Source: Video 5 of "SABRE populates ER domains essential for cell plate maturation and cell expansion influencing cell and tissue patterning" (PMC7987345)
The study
The authors use CRISPR-Cas9 to disrupt the single SABRE gene in the moss Physcomitrium patens, and use live imaging to ask what the gene does in cell growth and division. The young moss tissue, called protonemata, is made of branching filaments one cell thick. The apical cell of each filament grows at its tip and divides.

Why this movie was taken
It follows living ∆sabre (SABRE null mutant) protonemal tissue over a long period in plain transmitted light. There is one panel and no wild type control alongside. No fluorescent marker or dye is described for it, so the colours are those seen by a colour brightfield camera. Each frame is an extended-depth-of-focus image, made by combining a stack of focal planes. For this kind of imaging, plants grew in liquid medium in a microfluidic device, with white light left on between time points. One frame every 10 min; the printed clock runs from 0 to 2880 min. Playback 8 fps. Scale bar 5 µm.

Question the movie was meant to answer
How do the shape, growth, division and visible contents of a cell without SABRE change over time, and if something changes, when and where?

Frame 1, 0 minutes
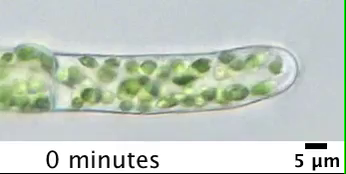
A moss protonemal filament extends by tip growth: its apical cell delivers membrane and wall material to the dome by secretory vesicles, guided by actin and microtubules, while turgor stretches the newly made, yielding wall. The apical cell then divides across the filament, building a cell plate outward to the side walls, so that one daughter remains the tip and the other becomes subapical and may branch. This movie asks how well a cell without SABRE can keep up that cycle of expansion, division and wall building, and whether its contents stay healthy over two days.

At the start, the ∆sabre apical cell looks alive and turgid. It is about 55 µm long, with a smooth, rounded tip and a continuous wall, and a finished cross wall separates it from its neighbour. Chlorophyll absorption makes the plump chloroplasts stand out along the cell, and they leave a small clear cap at the very tip, consistent with polarized cytoplasm. The paler spaces between them are probably vacuole and cytoplasm; a small outlined body behind the tip cannot be identified without a marker. The subapical cell bulges at one corner beside the cross wall, perhaps an early branch or local swelling. One frame cannot show whether the tip is growing.

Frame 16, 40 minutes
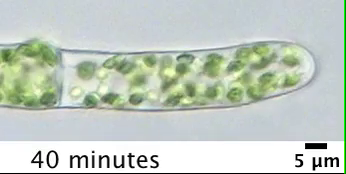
The ∆sabre apical cell is alive and growing at its tip, but slowly. Measured from its cross wall, which removes the small drift of the whole filament, it lengthens by about 2.5 µm in 40 minutes, or roughly 4 µm per hour. The dome stays smooth and rounded and the flanks do not visibly widen, so secretion of new wall is probably still focused at the apex and balanced against turgor. Reported wild-type rates are about 6 µm per hour for chloronemata and several-fold higher for caulonemata, but this movie has no control.

Inside, chloroplasts change neighbours between time points, and more of them gather behind the dome while the zone beside the cross wall clears. This probably reflects transport along the cytoskeleton, with vacuole filling the base. A thin chloroplast-free cap persists as the tip advances, so polarity is holding. The pale round bodies near the base cannot be identified. No new cross wall appears, and the subapical bulge does not clearly enlarge.

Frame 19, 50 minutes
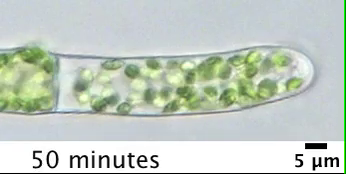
The ∆sabre apical cell keeps its polarity and turgor while its organelles move, with no sign of division or damage. Measured from the cross wall, it is about 0.5 µm longer. That is close to the measurement limit over 10 minutes but fits the slow earlier rate of about 4 µm per hour. The dome stays smooth, and chloroplasts still leave the extreme apex clear.

The chloroplasts are redistributed along the whole cell, and those nearest the cross wall now sit a little farther from it, leaving a wider clear base. Organelles are probably still being carried along actin and microtubules, with vacuole occupying the base, though single chloroplasts cannot be followed reliably across 10 minutes. A grey, chloroplast-free space persists in the basal half; it could be vacuole or the nuclear region.

More pale bodies appear among the darker chloroplasts. They may be chloroplasts at another focal depth, so this is not evidence of pigment loss. The subapical bulge has not grown.

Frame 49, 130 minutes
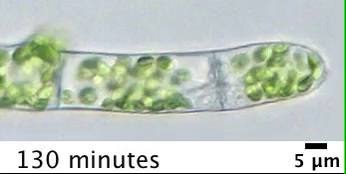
The ∆sabre apical cell divides. By 70 minutes the chloroplasts have left a clear band about 60% of the way to the tip, probably the spindle or early phragmoplast zone. A faint partition is visible by 80 minutes and a wall-to-wall line by 100, leaving a tip daughter of about 24 µm and a subapical one of about 36 µm. The site makes the earlier basal grey space more likely vacuole than nucleus.

The cell can therefore start a plate and guide it to the side walls, but the plate looks uneven. By 130 minutes grey, fibrous material thickens around it and spreads into the subapical daughter. This could be lingering cytoplasmic strands and membranes, or misdirected wall material; transmitted light cannot show whether the plate is sealed.

Elongation totals about 2 µm, nearly all by 80 minutes, and chloroplasts now crowd into the formerly clear apical cap, so tip polarity may be weakening. The older subapical bulge grows outward, probably as a branch.

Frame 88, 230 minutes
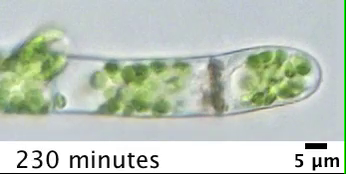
The new division site is failing to mature cleanly, and growth at the tip has stopped. Instead of thinning into a smooth cross wall, the grey material around the plate condenses by 180 minutes, turns brown from about 200 and is thick and granular by 230. Its persistence makes my earlier idea of lingering normal cytoplasmic strands less likely. The browning is probably oxidized phenolics deposited with abnormal wall material or trapped cytoplasm, but there is no stain to test this.

The tip daughter stays about 24 µm long. Its chloroplasts pull into a compact mass, and by 230 minutes a curved boundary bows away from the plate. This could be protoplast retraction through leakage or turgor loss, or the edge of a vacuole. The clear apical cap has returned, but without elongation it does not show restored polarity.

The subapical daughter's chloroplasts look rounder and draw together too. The older neighbour's branch, by contrast, extends with a clear rounded tip, so ∆sabre cells here can still expand, and the trouble centres on the recent division.

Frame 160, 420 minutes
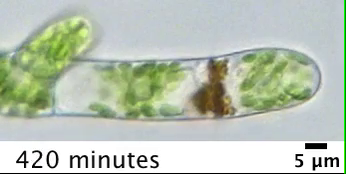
The failed division site keeps accumulating material while both daughters remain alive. The deposit turns from grey-brown to granular amber by 300 minutes, then grows darker and lopsided. By 420 minutes it forms a wedge, up to about 10 µm wide, that extends mainly into the subapical daughter along one side wall. Oxidation of phenolics in trapped cytoplasm or abnormal wall is still probable. A fine boundary curves around the deposit on the subapical side, perhaps plasma membrane or tonoplast walling it off.

The tip daughter stays near 24 µm, so its tip growth remains arrested. Yet its chloroplasts spread out of their compact mass toward the apex and side walls, and many now look flattened in what is probably thin cortical cytoplasm around vacuole. The curved boundary seen at 230 minutes does not persist, which argues against lasting protoplast retraction. Chloroplasts in the subapical daughter also keep rearranging.

The older neighbour's branch gains about 5–6 µm, under 2 µm per hour, so expansion continues away from the damaged plate.

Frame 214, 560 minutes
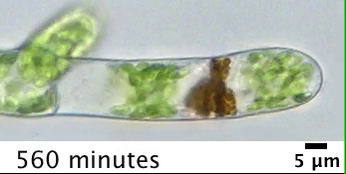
The older neighbour probably divides, cutting off its branch as a separate cell. A pale space lies in the branch by 440–470 minutes, a fine line crosses its base at 480–490, and from 500 a paired, curved line spans the base. This fits a cell plate maturing into a cross wall, although the neighbour's side wall runs beneath the branch here and may add to the line. No brown material gathers on it, unlike the apical cell's plate. The branch gains about 2 µm, mostly before 450.

The pressure balance seems to be shifting too. The older cross wall, straight at 420 minutes, bows into the subapical daughter from about 520 and is clearly convex by 560. The neighbour therefore probably has the higher turgor, as expected if the subapical daughter is losing water or solutes through its damaged division site. Renewed swelling of the neighbour could also bend this wall.

The subapical daughter's chloroplasts draw into a compact, waisted mass, widening the clear base from about 8 to 12 µm, while the outer wall keeps its shape. Its deposit keeps accumulating, darkening and widening from about 10 to 12 µm. The tip daughter remains arrested, its chloroplasts still rearranging.

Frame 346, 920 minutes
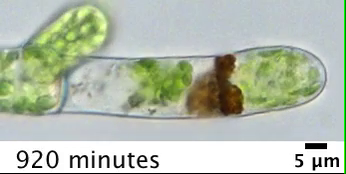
The subapical daughter is deteriorating, while the tip daughter on the far side of the failed plate keeps its contents spread out. The subapical chloroplasts condense into a smaller clump by 680 minutes and never refill the cell, although the clump still changes shape. Dark specks appear beside the deposit by 740 and are scattered toward the base from 800. They are probably debris or precipitated phenolics moving in a vacuole or lysed sap; persistent green means chlorophyll remains, not that the cell is viable.

The older cross wall straightens around 630, then bows again, so the 560-minute bulge was not a steady shift. From about 740–760 a pale tan layer with faint streaks parallel to the wall builds on the neighbour's side of it. The neighbour is probably reinforcing this wall while the subapical daughter still moves its chloroplasts, and a lasting turgor drop in that daughter is plausible.

The deposit darkens into a band along the plate and stops spreading by about 840, its subapical wedge staying paler and diffuse. The tip daughter does not elongate, but its chloroplasts spread up to the deposit. The neighbour's branch gains only 1–2 µm, and its basal boundary persists without browning.

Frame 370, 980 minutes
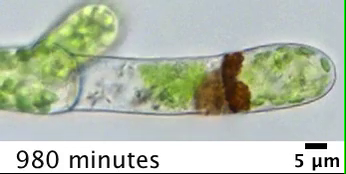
The subapical daughter probably dies in this interval, its remaining chloroplasts losing integrity abruptly. Through 940 minutes they form a lumpy clump of distinct bodies. By 950 those outlines have blurred into a paler, more uniform mass that spreads against the deposit, and the mass barely changes through 980. This fits rupture of the vacuole and then the chloroplast envelopes, with chlorophyll-bearing membranes left behind; without a viability dye, severe chloroplast swelling remains possible.

The older cross wall bows farther into this cell, most clearly from 960, as expected if its remaining turgor has gone while the neighbour's persists. The stiff side walls keep the dead or dying cell from visibly collapsing.

The tip daughter stays alive but arrested. Its chloroplasts remain discrete and keep moving, several now lying flat along the side walls and apex around a paler centre, so the deposit-laden plate still appears to isolate it. The neighbour's branch does not measurably lengthen once filament drift is removed, and the deposit hardly changes.

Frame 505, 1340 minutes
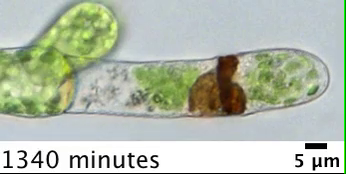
The older neighbour is walling itself off from the dead subapical daughter. The tan layer inside its bowed cross wall, already building before that daughter's chloroplasts collapsed, becomes amber by 1160 minutes and is a lens-shaped pad about 3 µm thick by 1340. This is probably new wall material impregnated with phenolics, a wound-like defence; moss tissue attacked by a fungus reinforces its walls with phenolics in a similar way (PMC4613308). Unlike the failed plate, it forms at a wall that was already complete, so browning need not mark a division defect. The wall's more domed shape by 1100 fits the neighbour's turgor pushing into an unpressurized cell, and its chloroplasts still rearrange.

The subapical daughter's chlorophyll mass and specks stay fixed, strengthening the case for death. Its wedge deposit is dense and sharply rounded by 1040, then stable.

The tip daughter now probably fails too. Its chloroplasts move and reshape through about 1160, then its contents turn granular by about 1240 and barely shift from 1260. The plate's isolation, which I inferred earlier, may have only delayed its decline. The branch looks plumper without clear elongation, but it swings out of focus between about 1040 and 1240, so a change in its tilt could explain this.

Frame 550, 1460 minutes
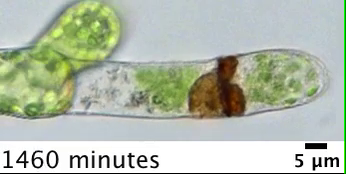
The tip daughter is now most likely dead. Its chloroplasts and granular contents hold nearly the same positions throughout these two hours, so the slowdown seen by 1340 minutes has become lasting arrest of organelle movement. From about 1400 a second, inner contour lies just behind its apical wall. This could be the remaining protoplast edge drawing back, or wall layers separating after turgor loss, though a tilt of the tip through the combined focal planes could also produce it. The outer wall still keeps the cell's shape.

The older neighbour and its branch stay alive: their chloroplasts take new positions every 20 minutes, and the branch expands by at most about 0.5 µm. The neighbour's amber pad persists without clear thickening, so this probable wound barrier appears largely established, and its domed cross wall implies that turgor is retained.

The subapical remains stay fixed. The plate deposit becomes more visibly lobed and waisted but does not spread, consistent with cracking or a slight tilt more than active secretion.

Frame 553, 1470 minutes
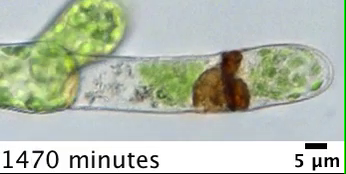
The older neighbour remains the active cell, while both cells beyond its cross wall stay inert. In 10 minutes its chloroplasts take up a new arrangement, and a curved boundary appears around a cluster near the cross wall. This may be the edge of a vacuole or the nuclear region coming into view, but no new cross wall is evident. The amber pad now shows along more of the domed wall, probably because chloroplasts moved off its lower part rather than because new material was deposited so quickly. The branch also reshuffles its chloroplasts but does not measurably lengthen once filament drift is removed.

The tip daughter's chloroplasts keep their relative positions, including the distinct one beside the apex, so they are carried passively with the filament. Their outlines look crisper, most likely from focus rather than recovery. The inner contour at the apex persists, again compatible with protoplast retraction or wall separation. The subapical remains and plate deposit are unchanged.

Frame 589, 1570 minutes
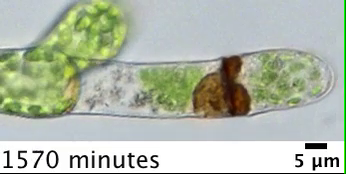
The older neighbour is still reorganizing its living cytoplasm. The curved boundary beside its cross wall lasts only until about 1500 minutes and is gone by 1520, so it was not a new wall; a shifting vacuole or nuclear region remains plausible. Its chloroplasts then become more distinct along the side walls around a paler middle. By 1550 a narrow pale gap separates those near the branch base, and by 1570 a faint line runs inward from the side wall there. A cytoplasmic strand or vacuole edge is the likeliest reading, since no complete wall is visible and the branch is already bounded at its base by the older curved line.

The branch reshuffles its chloroplasts without clear elongation, and the amber pad stays stable.

In the tip daughter, the distinct chloroplast beside the apex keeps its place and looks paler after about 1530. It looked similarly pale around 1400–1440 and dark again at 1480, so this change mostly follows focus. The slow loss of green from both dead cells is more informative: it has been under way for hours while the living neighbour keeps its colour, which points to pigment breakdown after death. Their remnants and the plate deposit hold their positions.

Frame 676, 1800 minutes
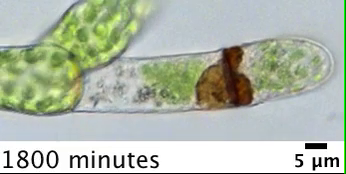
The older neighbour's branch resumes clear expansion while the two cells beyond the failed plate stay inert. After little change to 1600 minutes, the branch pushes outward steadily, adding at least 5 µm by 1800. Its tip leaves the field, so its full length is unknown. Its end looks paler than the chloroplast-filled body, which would fit a polarized tip cap, but it is also out of focus.

The branch is probably already a separate cell. The faint line seen in the neighbour at 1570 minutes is gone by about 1620, so it was not a wall. The curved boundary at the branch base becomes sharper by 1640 as this region comes into better focus, but it is the same line that appeared near 500 minutes, bowing into the branch. It has carried no brown deposit for more than 20 hours, so if it is a cross wall, division without SABRE does not inevitably fail. A small dark corner, visible since about 1500 where the three walls meet, is worth watching.

The neighbour's chloroplasts spread into distinct bodies among paler spaces, consistent with living, vacuolated cytoplasm. Its domed cross wall suggests it retains turgor.

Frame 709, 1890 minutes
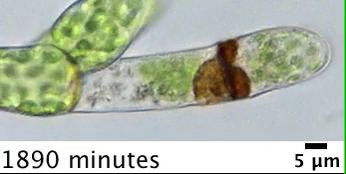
The wall between the older neighbour and its branch looks denser at one end, though this need not be new material. The dark corner where the three walls meet lengthens along the curved boundary from about 1830 minutes and is a tapered dark streak by 1890. The first failed plate also passed through a grey stage before browning, so phenolic or misplaced wall deposition is possible. But that plate turned brown within about two hours of forming, whereas this boundary has stayed free of brown for some 23 hours. The dead filament is also swinging past it, so a wall junction seen obliquely is more likely.

Both adjoining cells remain alive. The neighbour's chloroplasts keep rearranging, several now flattened along its side wall, and the branch's chloroplasts separate into distinct bodies, leaving its far basal corner paler. Branch growth cannot be measured with its tip outside the field.

The amber pad is stable. The dead tip daughter swings slightly, with a small kink in the side wall at the deposit, probably passive bending there rather than growth.

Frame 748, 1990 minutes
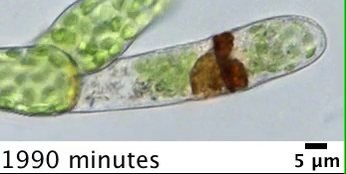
The older neighbour and its branch remain alive, and the partition between them is not following the first plate toward browning. The dark streak stays strong to about 1940 minutes, then narrows; by 1990 a thin, tapered grey edge remains near the junction and the rest of the boundary is a smooth curve. Persistence without colour change fits a tilted or overlapping wall better than abnormal deposition. A cross wall formed without SABRE may therefore look normal for a day or more.

The neighbour's chloroplasts keep changing places; one presses against the amber pad around 1970 and has moved away by 1990, while the pad itself is stable. The branch's chloroplasts also rearrange, and its visible part looks slightly broader, which could be slow expansion or a change in angle.

The dead cells swing passively, moving the dead tip about 4 µm, their contents holding their relative positions. The side-wall kink at the deposit smooths out, and the inner apical contour becomes harder to separate, so tilt probably contributed to both.

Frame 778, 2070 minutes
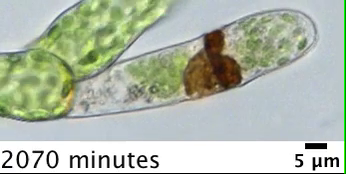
The older neighbour and its branch remain the only visibly active cells, still reorganizing their cytoplasm beside two dead ones. Their chloroplasts change arrangement between time points. By 2030 minutes one settles flat against the neighbour's amber pad and stays there to 2070, so living cytoplasm probably still lines this barrier. The pad does not clearly thicken, and the wall keeps its dome, consistent with retained turgor.

The partition at the branch base stays a smooth, thin curve without browning. This adds over an hour of support for a largely normal-looking wall, although its seal cannot be tested here. The branch's chloroplasts become more crowded in view, but with its tip outside the field, growth cannot be measured.

The dead part of the filament swings roughly 3 µm at its tip toward the branch, and the side-wall kink beside the deposit becomes clearer again. Its return fits passive bending or tilt. The remnants inside both dead cells keep their relative positions, and the deposit neither spreads nor shrinks.

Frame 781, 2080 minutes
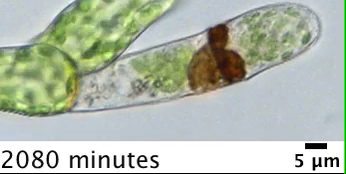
The older neighbour and its branch keep rearranging their living cytoplasm, with no sign of division or new damage in these 10 minutes. Most of the neighbour's chloroplasts take up a new pattern, yet the flattened one against its cross wall stays, which supports a thin layer of living cytoplasm still lining the amber pad. That pad now looks faintly streaked along the wall; it could be layered wall material, but a slight change of focus or tilt would show the same, and it is no thicker.

The branch's chloroplasts also shift, and one paler, outlined region appears along its outer flank, possibly a vacuole edge or a chloroplast group. The partition at its base stays smooth and unbrowned.

The whole filament moves together by 1–2 µm, so the dead tip's displacement is passive rather than growth. The remnants in both dead cells and the lobed deposit hold their relative positions.

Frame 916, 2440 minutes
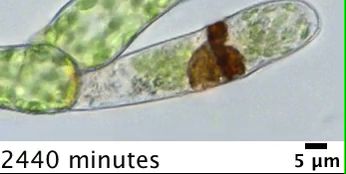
The older neighbour and its branch remain alive, and the branch appears to be becoming more vacuolated. From about 2200 minutes its middle is paler, with chloroplasts spread as separate bodies or flattened along the walls. This fits a large central vacuole pressing cytoplasm outward, though chloroplast movement alone could expose the same space. The visible part is perhaps 1 µm broader, which could be slow expansion or tilt.

The partition at the branch base still does not brown. Its grey edge varies in thickness, as a tilted wall would. The neighbour's chloroplasts come and go at its amber pad: the flattened one has left by 2140, another lies there at 2380 and has gone by 2440. Living cytoplasm therefore still reaches this stable barrier. A curved boundary also appears inside the neighbour at 2440, but a similar one vanished after 1500, so it is not yet evidence of a new wall.

Beyond the pad, both dead cells and the deposit stay fixed. Their remaining green fades by roughly a fifth in these six hours while the living neighbour keeps most of its own, continuing a decline that began soon after each cell stopped moving. Slow chlorophyll breakdown is therefore more likely than a focus effect.

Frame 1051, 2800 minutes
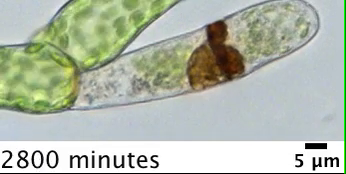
The older neighbour and its branch remain alive, and both now look like mature, vacuolated cells. The curved boundary inside the neighbour at 2440 minutes is gone by 2500, so, like the one near 1500, it was not a new wall. From about 2620 the neighbour's chloroplasts stand out singly, several flattened against the side wall and the partition with the branch, around a paler middle. The branch's chloroplasts are similarly spaced. A large vacuole probably presses thin cytoplasm against the walls, although positioning under the constant light could contribute.

The branch partition still has no brown deposit, about 38 hours after it appeared near 500 minutes. If it is a cross wall, a ∆sabre division can look successful. The amber pad does not thicken.

In both dead cells, chlorophyll remnants fade further without changing relative position, strengthening the case for slow pigment breakdown. The outer walls keep their shape, and the plate deposit is stable.

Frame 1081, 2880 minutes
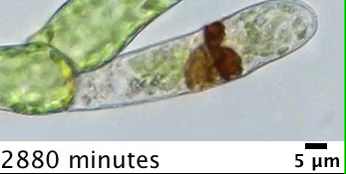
The older neighbour and its branch end the movie alive. Their chloroplasts keep changing places: several remain flattened beneath the neighbour's side wall and the partition with the branch, consistent with thin cortical cytoplasm around vacuole. Brighter yellow at the upper end of the wound pad by 2870–2880 minutes is probably a chloroplast overlapping the amber material, since the pad is no thicker. The branch partition remains free of brown deposit.

The dead cells show no recovery. From about 2850, oval remnants along the tip daughter's flank look more distinct, but the deposit's lobes change outline at the same time, so a slight roll or focus change is more likely than renewed organelle movement. The double apical contour is clearer again too, leaving wall separation or protoplast retraction unresolved.

Over two days, growth arrest, browning and sequential death all followed one division, while neighbouring cells survived. This points to faulty plate maturation, though without a control it cannot establish SABRE's role.

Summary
A moss filament grows as its apical cell secretes wall at the tip under turgor. It then divides by building a cell plate that must fuse with the side walls and mature into a sealed cross wall. The ∆sabre apical cell first elongated slowly, about 4 µm per hour, with a smooth dome and mobile chloroplasts. It divided at 70–100 minutes, and elongation nearly ceased by 80. The plate gathered grey material by 130 minutes, browned from about 200, carried a wedge-shaped deposit by 420 and kept spreading until about 840. The older neighbour probably divided too: a curved boundary cut off its branch from about 480–500 minutes and never browned. The subapical daughter's chloroplasts lost their outlines abruptly at 950 minutes, probably marking death. The tip daughter kept moving its chloroplasts until about 1160 minutes, then became granular and was still from about 1260. The neighbour began a tan layer on the wall facing the failing cell from about 740–760 minutes; it became an amber pad by 1160, and the wall domed outward, consistent with retained turgor. Neighbour and branch stayed active to 2880 minutes.

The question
The movie answers the descriptive question clearly, but the role of SABRE only partly. The cell looked healthy and grew before division (0–80 minutes). Trouble began at the new plate: grey material by 130 minutes, brown from 200, dense deposits at 420. Both daughters stopped elongating, then lost chloroplast organization or movement in turn: the subapical one at 950, the tip one by about 1260. Chlorophyll in both then faded gradually to the end, from about 1200, while the living neighbour kept its colour and the dead cells' outer walls held their shape. The timing and place point to failed plate maturation. Still, this is one filament without a wild-type control, wall stain or viability dye, and its neighbour's probable division looked successful. The study's other movies support a link to SABRE: one side-by-side pair shows a wild-type tip advancing about 12 µm per hour and a ∆sabre tip about 2–3, and another shows misplaced callose at a failing ∆sabre plate where the control makes a thin, straight one.

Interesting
1. The neighbour's amber pad on an already complete wall suggests a wound barrier. Its first layer appeared about three hours before the adjoining cell's chloroplasts collapsed, so the neighbour may respond to a failing cell, not only a dead one. I am fairly sure of the deposition, less of its nature. Callose and phenolic stains after laser-killing one cell, in wild type and mutant, would test whether it needs SABRE.

2. The daughters died hours apart, despite sharing one faulty plate. The plate may leak unevenly, or the deposit may shield the tip daughter for a time. This is moderately uncertain, since death is inferred from lost movement and structure. A viability dye, a turgor assay and a mobile fluorescent protein, photoactivated in one daughter, would test sealing and timing.

3. The branch partition stayed unbrowned for about 40 hours after it appeared near 500 minutes, so failure may be variable or depend on cell type. I am only moderately sure it is a new wall, because the neighbour's side wall lies beneath the branch there. Imaging many divisions with plate-membrane, microtubule and callose markers would test this.

